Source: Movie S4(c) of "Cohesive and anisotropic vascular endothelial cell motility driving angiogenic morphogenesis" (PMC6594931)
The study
The authors culture pieces of mouse thoracic aorta in type I collagen gel with VEGF (50 ng/ml, uniform in the medium). Endothelial cells (ECs) form a sheet around the explant, from which branches sprout. The authors track single ECs in these branches and compare their movement with a mathematical model.

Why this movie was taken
It belongs to the aortic sheet removal assay. On day 4 or 5 the explant and the EC sheet were cut away with a scalpel and replaced with fresh collagen gel, leaving isolated branches without cells supplied from the sheet. S4(a)-(e) show different parts of isolated branches. Single greyscale fluorescence panel; bright spots are nuclei stained live with SYTO 16, which the authors use to label EC nuclei selectively. Confocal microscope, 10x objective; the methods give one image every 3 or 5 min, but not which applies here. No clock, scale bar or labels; the start time after cutting is not stated for this file.

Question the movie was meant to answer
How do individual ECs move within a branch, and how does the branch itself behave, once the supply of cells from the sheet is removed?

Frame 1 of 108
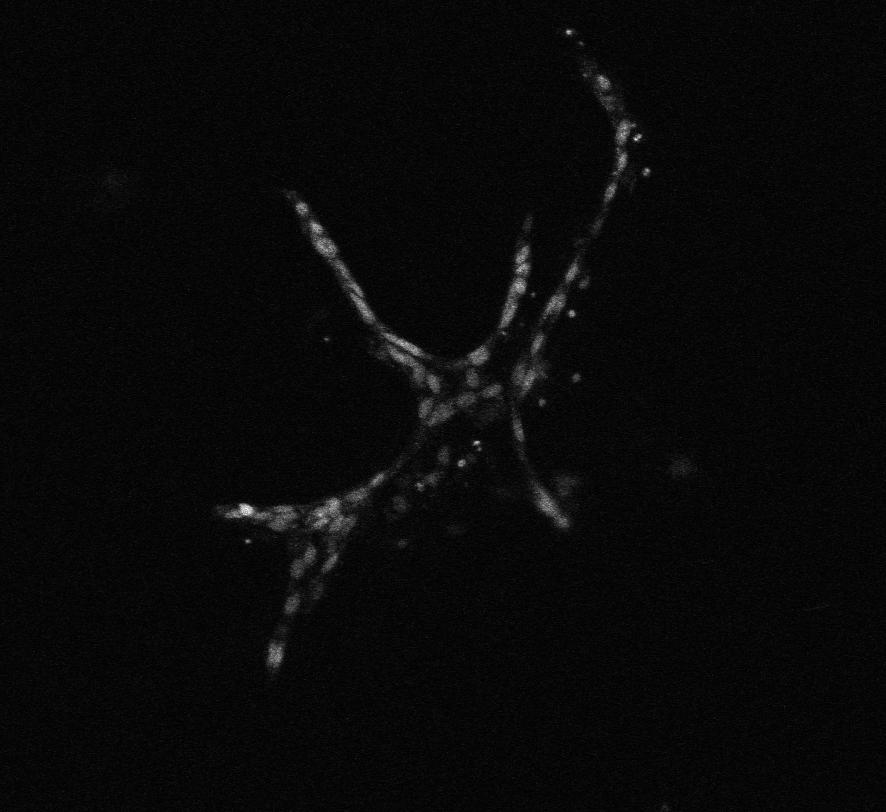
The endothelial cells here form an isolated piece of angiogenic network: several thin branches joined at a central junction, in collagen I and uniform VEGF, with the aortic sheet that fed them cut away. SYTO 16 reports only the nuclei, so cell borders, lumens and tip protrusions go unseen. In sprouting vessels generally, leading cells pull on and remodel the matrix while followers stay attached through VE-cadherin junctions; cells also migrate forward and backward along the branch, overtake one another and exchange the tip position. Elongation normally draws partly on cells arriving from behind. With that supply gone, any advance must come from division, or from redistribution of cells already present, which could thin or break the branch elsewhere.

At this point the network is continuous or nearly so. In the narrow arms, nuclei sit in single or double file and many are stretched along the axis, as expected of cells aligned in a thin cord, whereas at the junction and in the lower fork they are rounder and clustered, a possible local reserve. Nuclei lie close to most arm ends, but one frame cannot separate growing tips from cut ends. Small bright bodies beside the branches are probably fragments of dying cells, perhaps from the surgery. Direction of movement is not yet known.

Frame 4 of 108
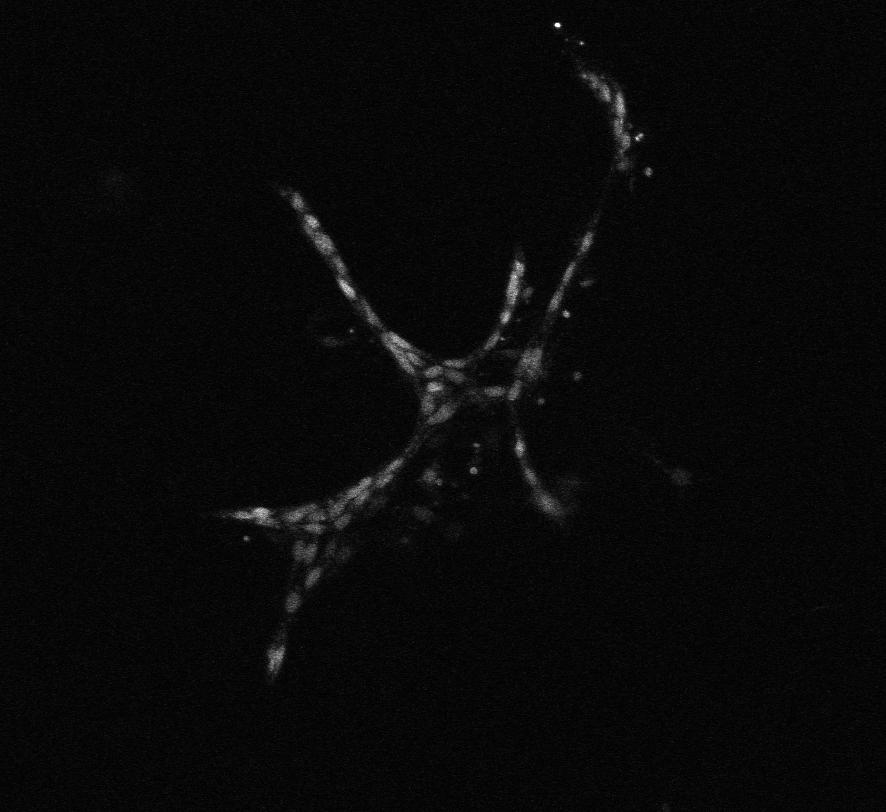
The endothelial cells are redistributing along the branches in both directions, while the network as a whole barely lengthens. In the long arm, the rear nuclei of the distal group move toward its tip, but the leading nuclei hardly advance, so cells crowd near the end and leave a nearly nucleus-free stretch behind them. Only a faint thread crosses it, probably stretched cytoplasm or an elongated cell. This fits a branch that stays fixed in supply, where forward movement is paid for by thinning behind.

The short neighbouring arm retracts steadily toward the junction, perhaps because its tip has lost grip on the collagen while its cells still pull. In the lower fork, nuclei shift into the once sparse stretch leading to the junction, and the bright nucleus near one end moves away from the tip. Nuclei now line up between the central cluster and the long arm's base, suggesting cells bridge them. I see no clear division, so migration alone explains these changes.

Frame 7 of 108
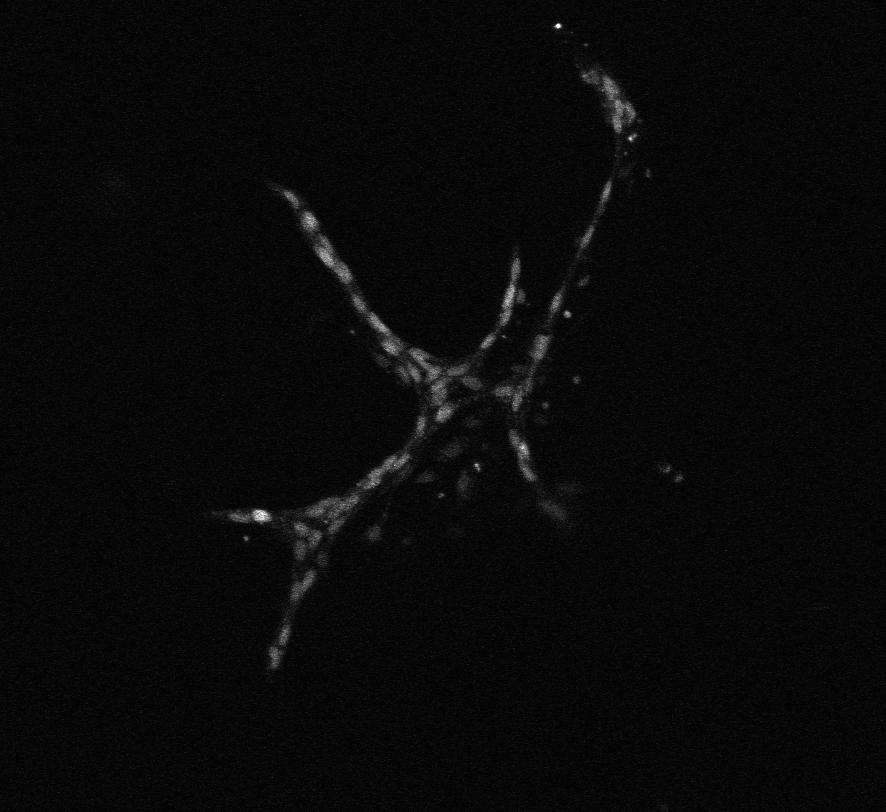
The endothelial cells are now refilling the stretch they had thinned. In the long arm, the distal group packs still closer to a tip that does not advance, while follower nuclei behind it move tipward in stretched single file and the cluster at the arm's base loosens, probably feeding that file. The earlier gap was therefore a temporary spacing between groups, not the start of a break.

Traffic differs by arm: nuclei leave the junction for the upper arm opposite, whose tip creeps out slightly, while nuclei from the lower fork keep moving toward the junction and may replace those departing. In the short arm, the tip has nearly stopped retracting and its nuclei look slimmer, so the retraction was not sustained.

Away from the network, an isolated cell loses its thin process, condenses, and then forms two bright pieces of nearly equal size and brightness lying end to end. Together they keep about the cell's earlier total signal, so division of this cell, or a lobed nucleus squeezing through the collagen, fits at least as well as apoptotic fragmentation. Two nuclei are now distinct at the lower fork's end, but they may simply have overlapped before.

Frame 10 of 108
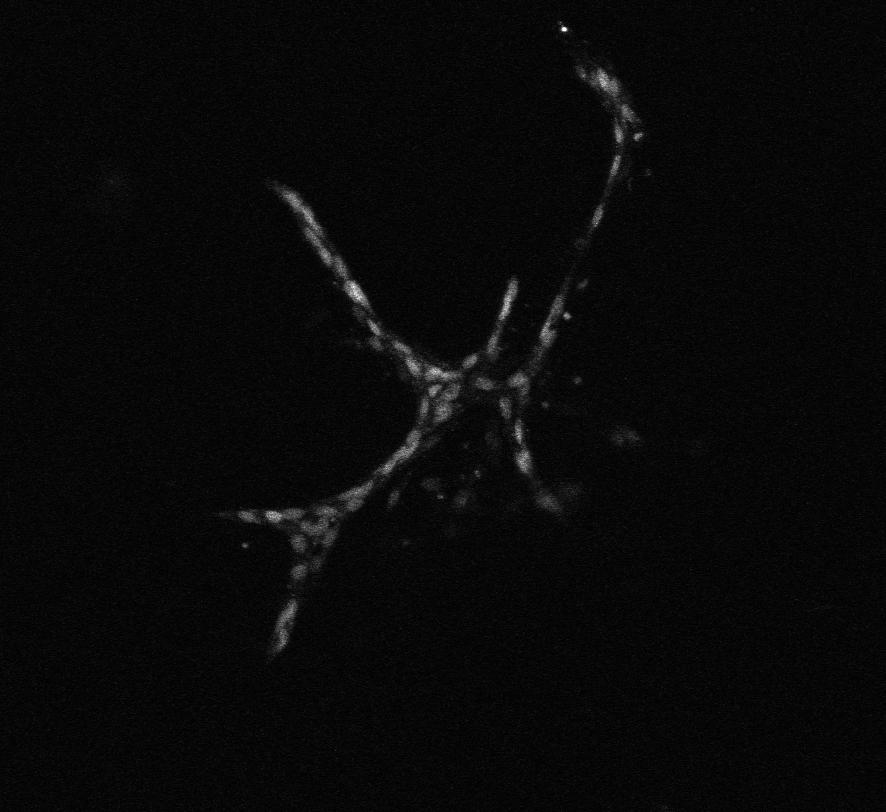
The endothelial cells keep rearranging without extending the branches. The short arm retracts again, mostly in one quick step, so its slowing was only a pause; intermittent slipping would suit contractile cells that repeatedly lose grip on the collagen, though adhesions are not labelled. The lower fork's downward end also shortens, and nuclei in its other arm drift inward, consistent with net movement toward the junction.

In the long arm, the two leading follower nuclei catch up with the distal group while those nearer the base hardly move, reopening a sparse stretch behind them. The earlier refilling therefore did not even out spacing. Nuclei cross the bridge from the central cluster to this arm's base, and another enters the adjoining lower branch, so cells from the junction are probably distributed both ways.

The isolated cell's two bright pieces soften within a frame, and a two-lobed body then travels steadily toward the network while a much fainter one stays behind. Such motility argues against death; the body could be paired daughters or one cell with a lobed nucleus, perhaps non-endothelial.

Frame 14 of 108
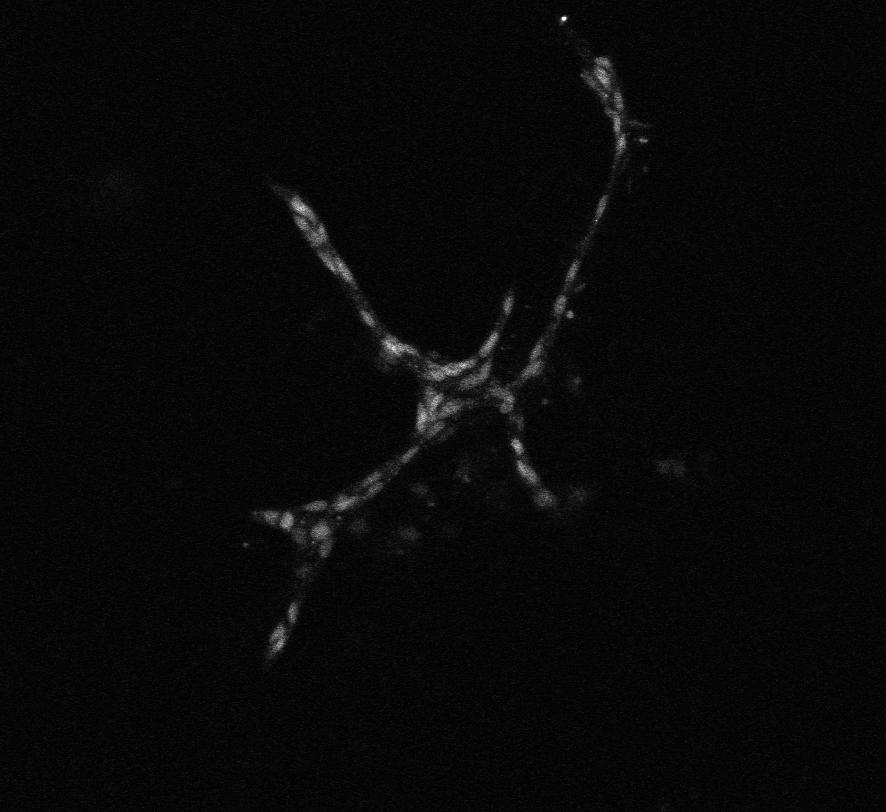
The endothelial cells are now pulling the network's centre together while the arms break up into packed and sparse stretches. Nuclei from the upper fork segment join the central cluster, leaving that segment's neck thin. The node at the base of the long arm shifts toward this cluster, and a nucleus in the short arm slides junctionward. Junctional tension could draw these parts together, as could cells migrating inward; nuclei alone cannot separate them.

In the arm opposite the long one, nuclei bunch two abreast near a tip that does not advance and also at its base, opening a sparse middle. In the long arm, followers spread more evenly again and the leading group edges slightly outward. The fork's sideways end holds, then retracts abruptly, resembling the short arm's earlier slip. Its downward end no longer shortens, but its terminal nuclei are separating from the fork.

The isolated soft body now moves away from the network, so its earlier approach was not sustained attraction; a wandering cell fits better.

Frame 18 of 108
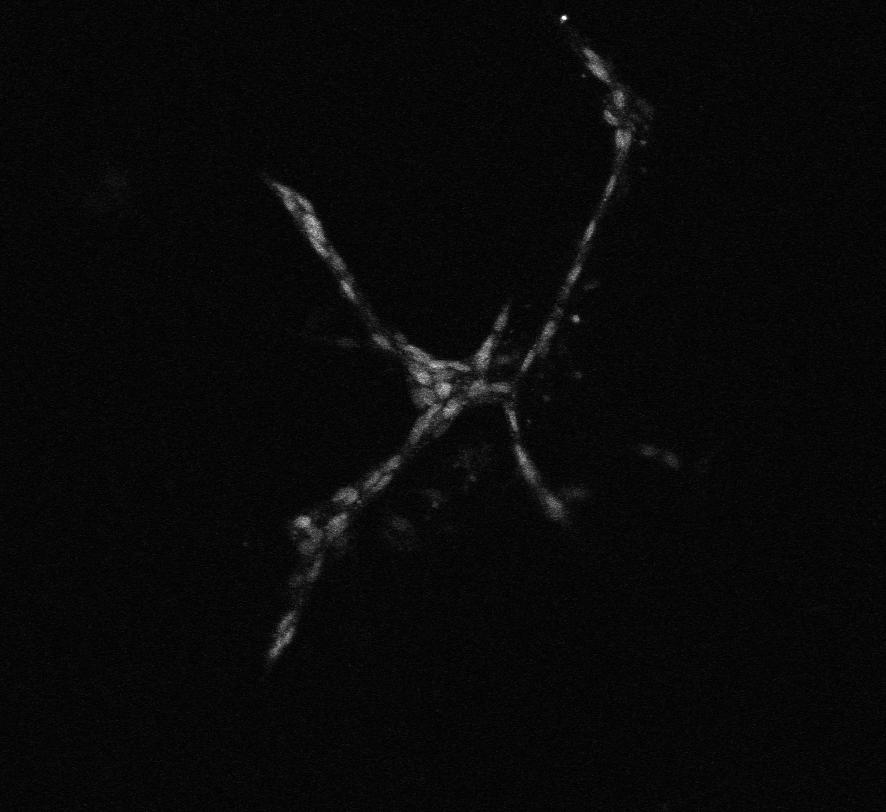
The endothelial cells keep drawing the network's centre into a compact mass while streaming outward along some arms. Nuclei at the base of the arm opposite the long one slide into the junction, the gap inside it closes, and the once-curved fork segment straightens, which favours rising tension, though inward migration may contribute.

In the long arm, the followers advance tipward almost as a file, leaving a thin base. Its distal group splits: slender leaders push outward while rounder nuclei lag behind. Nuclei in the adjoining lower branch also shift outward and its end extends slightly, so the node between these branches thins.

The fork's sideways end finishes retracting and its nuclei round up into a clump. Nuclei now occupy the stretch toward the downward end, so that separation has not become a break. A faint elongated body beside the opposite arm's base drifts outward and shows a thin process; it could be an emerging endothelial cell or an out-of-focus wandering cell.

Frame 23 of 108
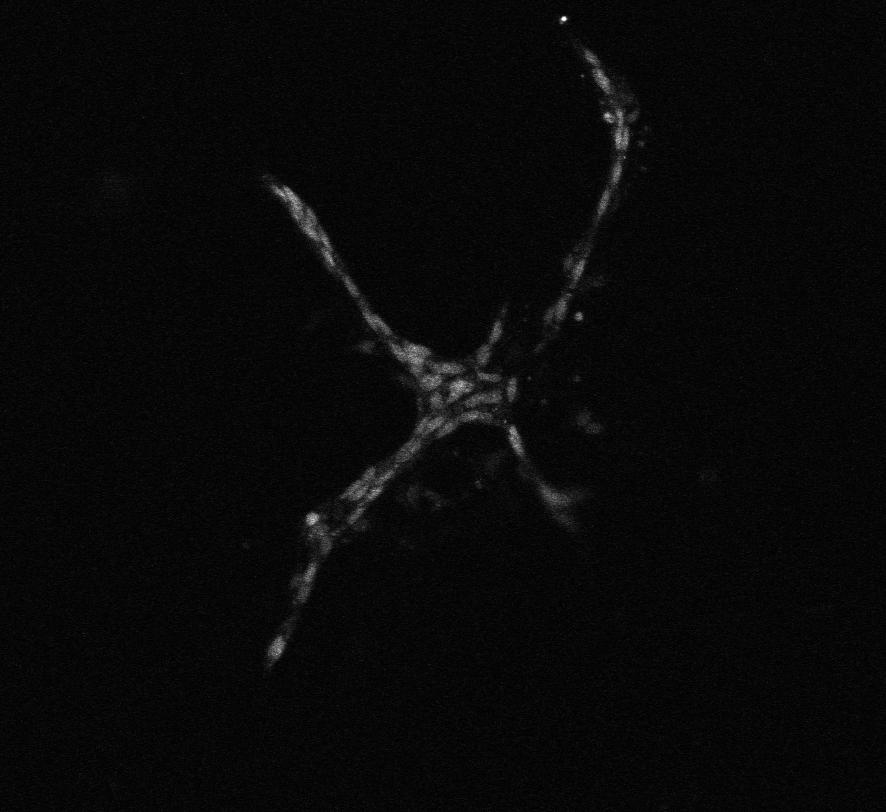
The endothelial cells pull apart at the base of the long arm. Its followers bunch farther out, while the nucleus behind them moves back into the junction, leaving only a faint strand across the widening gap. Opposed migration without resupply could thin the cord this way, and pulling by the junction could add to it; a thin cell may still span it, so I would not yet call this a break.

The returning nucleus joins a broadened central mass that has absorbed the bridge and node. Nuclei there spread several abreast in varied orientations, so cells are mixing rather than simply being compressed. In the long arm's distal part, followers close up behind the leaders, undoing the earlier split, but the tip hardly advances.

The fork's clump loosens into a slender double file toward the junction; one compact bright nucleus remains, its fate unclear. The faint body beside the opposite arm turns back toward it, weakening the idea of an emerging sprout.

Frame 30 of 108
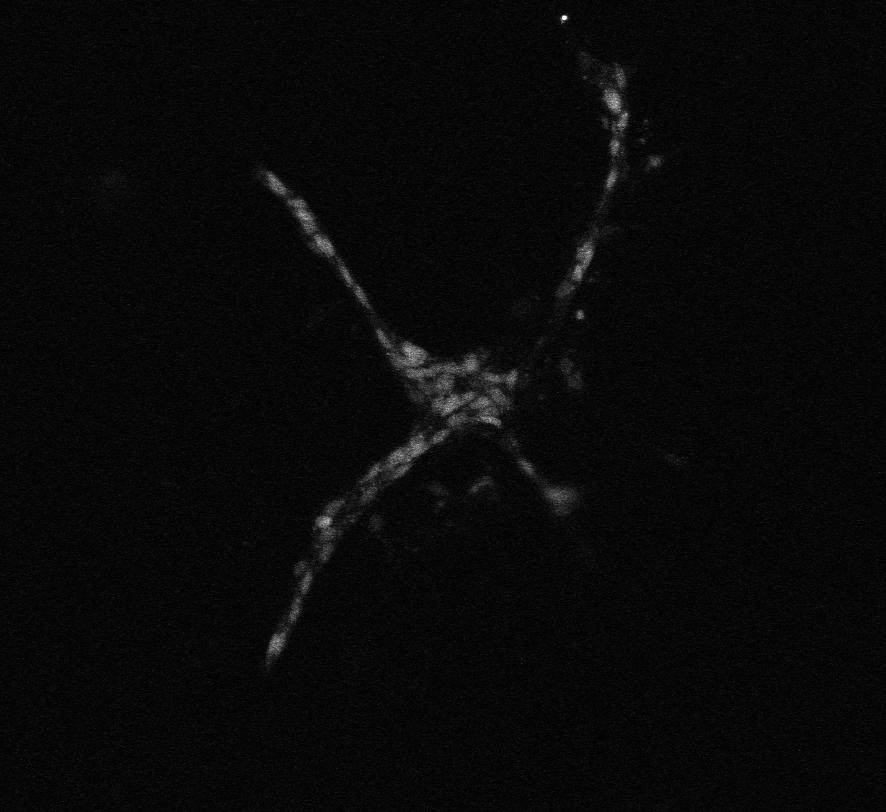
The endothelial cells withdraw the short arm completely: its spike shortens step by step and its nuclei end up within the central mass, so a branch here can be lost by resorption rather than by cell death. The long arm now retracts too. Its slender leaders fall back and round up while followers still press tipward, suggesting the tip has lost purchase on the collagen. The gap at its base widens, yet a faint strand persists, so I still would not call it a break.

The opposite arm behaves differently. Its tip creeps outward as two-abreast nuclei spread into single file and a few nuclei move out from the base, so the small gain comes from cells rearranging within the arm. The lower branch's end rounds back while a nucleus moves out toward it.

In the lower fork, the side clump merges into one smoothly curved cord, and the compact bright nucleus is drawn in without visibly fragmenting. The faint body beside the opposite arm disappears from view; it may have joined the arm or left focus.

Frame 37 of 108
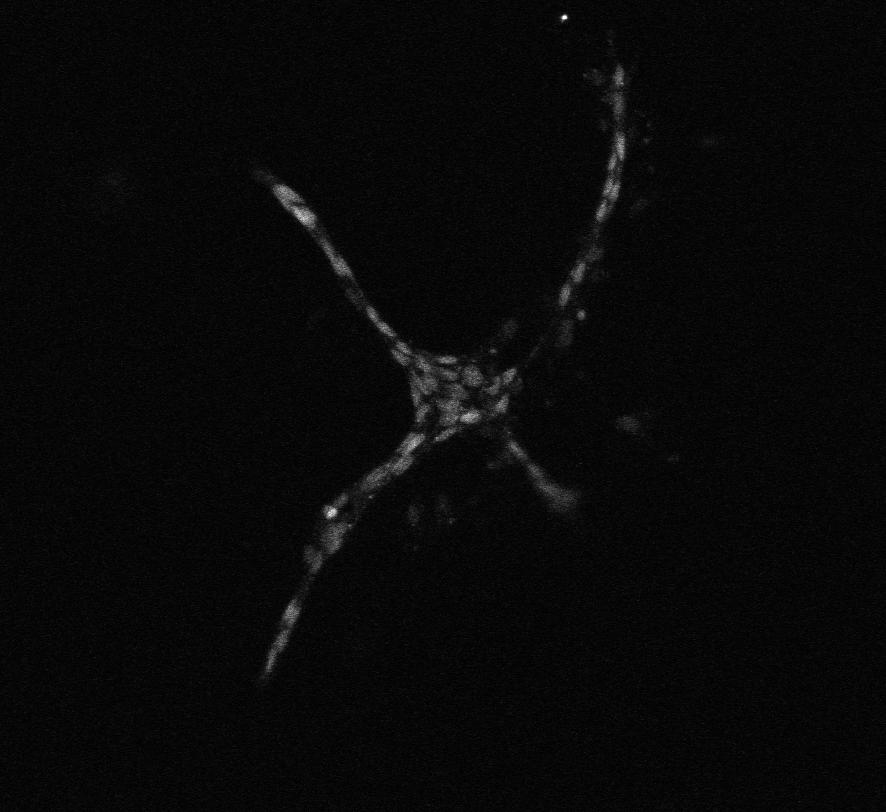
The endothelial cells reopen traffic between the central mass and two arms, while the mass tightens into a compact block with taut, inward-curving margins. In the opposite arm, nuclei from the base cluster stretch into single file and fill the sparse middle, yet the leading nuclei fall back into a bright, two-abreast group with only a faint tip beyond them, so the earlier outward creep was not sustained. A slender nucleus also leaves the mass for the lower branch, whose end holds still.

The long arm stops retracting. Its rounded leaders become slender and align along the axis, and a faint process reaches past them, probably renewed probing of the collagen, but the nuclei do not win back the ground they lost. The base gap remains, and the strand across it is now straight and clear, suggesting a cell or process under tension.

Where the short arm was absorbed, a small bright rod appears at the mass's edge and within a frame leaves only specks outside, perhaps a fragment of a dying cell, so some loss may accompany resorption. In the lower fork, the terminal nuclei move outward and thin the cord behind them. The compact nucleus there brightens, but no split or fragmentation is clear. A soft body beside the junction moves away, consistent with another wandering cell.

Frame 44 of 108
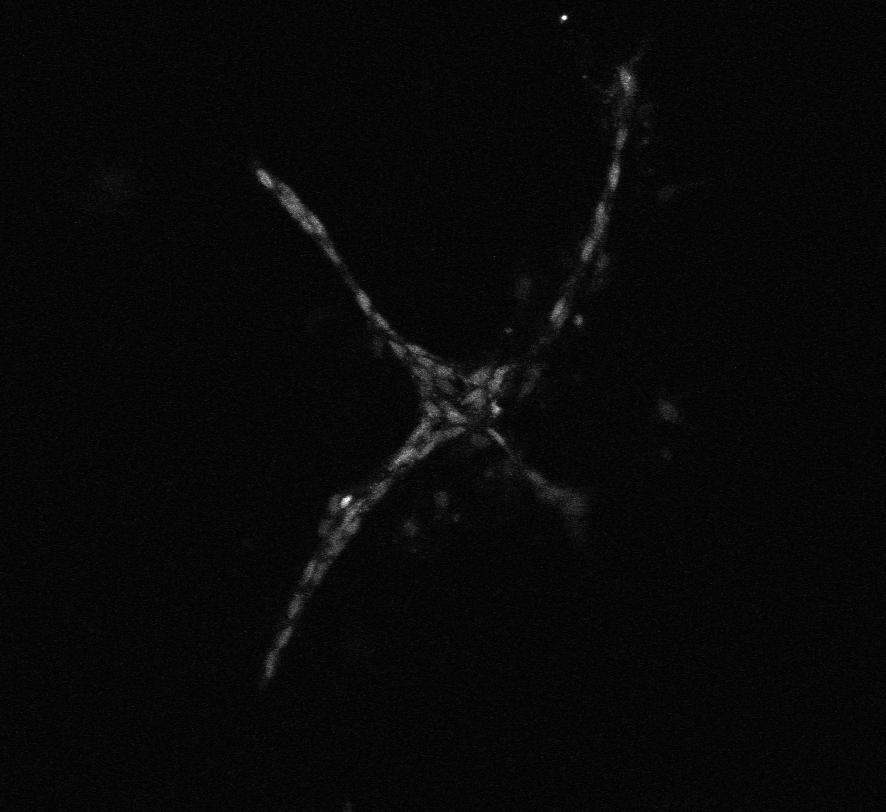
The endothelial cells loosen the compact central mass and realign along the arms that leave it. Its rounder nuclei become slender and line up toward the opposite arm and the lower fork, where two files now converge, leaving a nucleus-poor opening within a narrower junction. Cells spreading outward under tension would produce this, though a forming lumen or matrix gap cannot be excluded. At the mass's margin beside the lower branch, one nucleus is abruptly replaced by a small, very bright body in the last frame, as expected if a cell there condenses its chromatin and dies.

In the opposite arm, a bright nucleus slides forward into the faint tip, which creeps out by about a twentieth of the arm's length, while mid-arm nuclei join the group behind and the interior thins again. The long arm's rearmost large nucleus reverses toward the junction, shortening the basal gap and weakening the case for an impending break; thin processes mark its tip, suggesting it is probing the collagen.

The lower branch receives nuclei from the mass, and its end broadens and creeps outward. The fork's thinned stretch refills while its tip holds. Its bright compact nucleus elongates and moves junctionward without splitting or fragmenting, so its fate stays open.

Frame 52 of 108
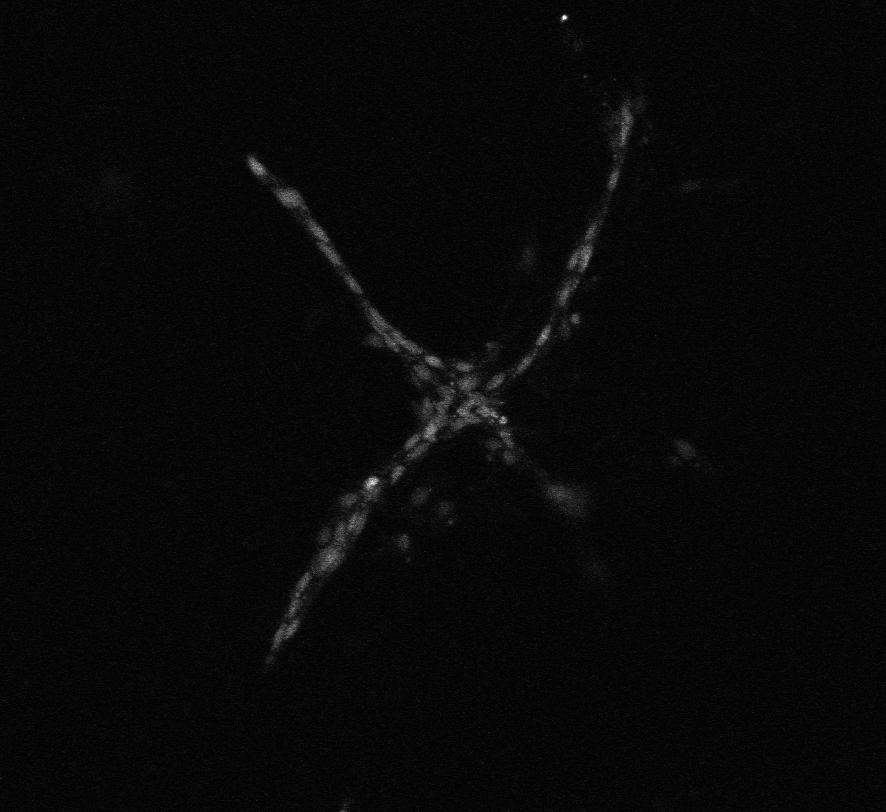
The endothelial cells repair the long arm's thinned base by moving back into it. Its rear nuclei stretch into single file and reach the central mass, so the gap was reversible spacing rather than a break. The cost appears at the other end: the tip holds until about frame 50, then slips back quickly and loses its thin process, consistent with a renewed loss of grip on the collagen.

The opposite arm's tip creeps outward as its packed distal group spreads along the axis, with the leader pulling ahead. In the lower branch, the neck fades while nuclei gather at its base and a rounded end remains outside. A blurred body separates beyond that end, perhaps a departing cell.

The central opening fills with nuclei, which argues against a stable lumen. At the margin of the mass, the condensed bright body splits at once into round beads, which regroup and shift beside the lower branch's base. This is the pattern of apoptotic fragmentation, so one cell of the network has probably died, though its type is not labelled apart from its nuclear dye. The lower fork's tip draws in slightly, and its compact bright nucleus travels junctionward intact, weakening the idea that it is about to divide or fragment.

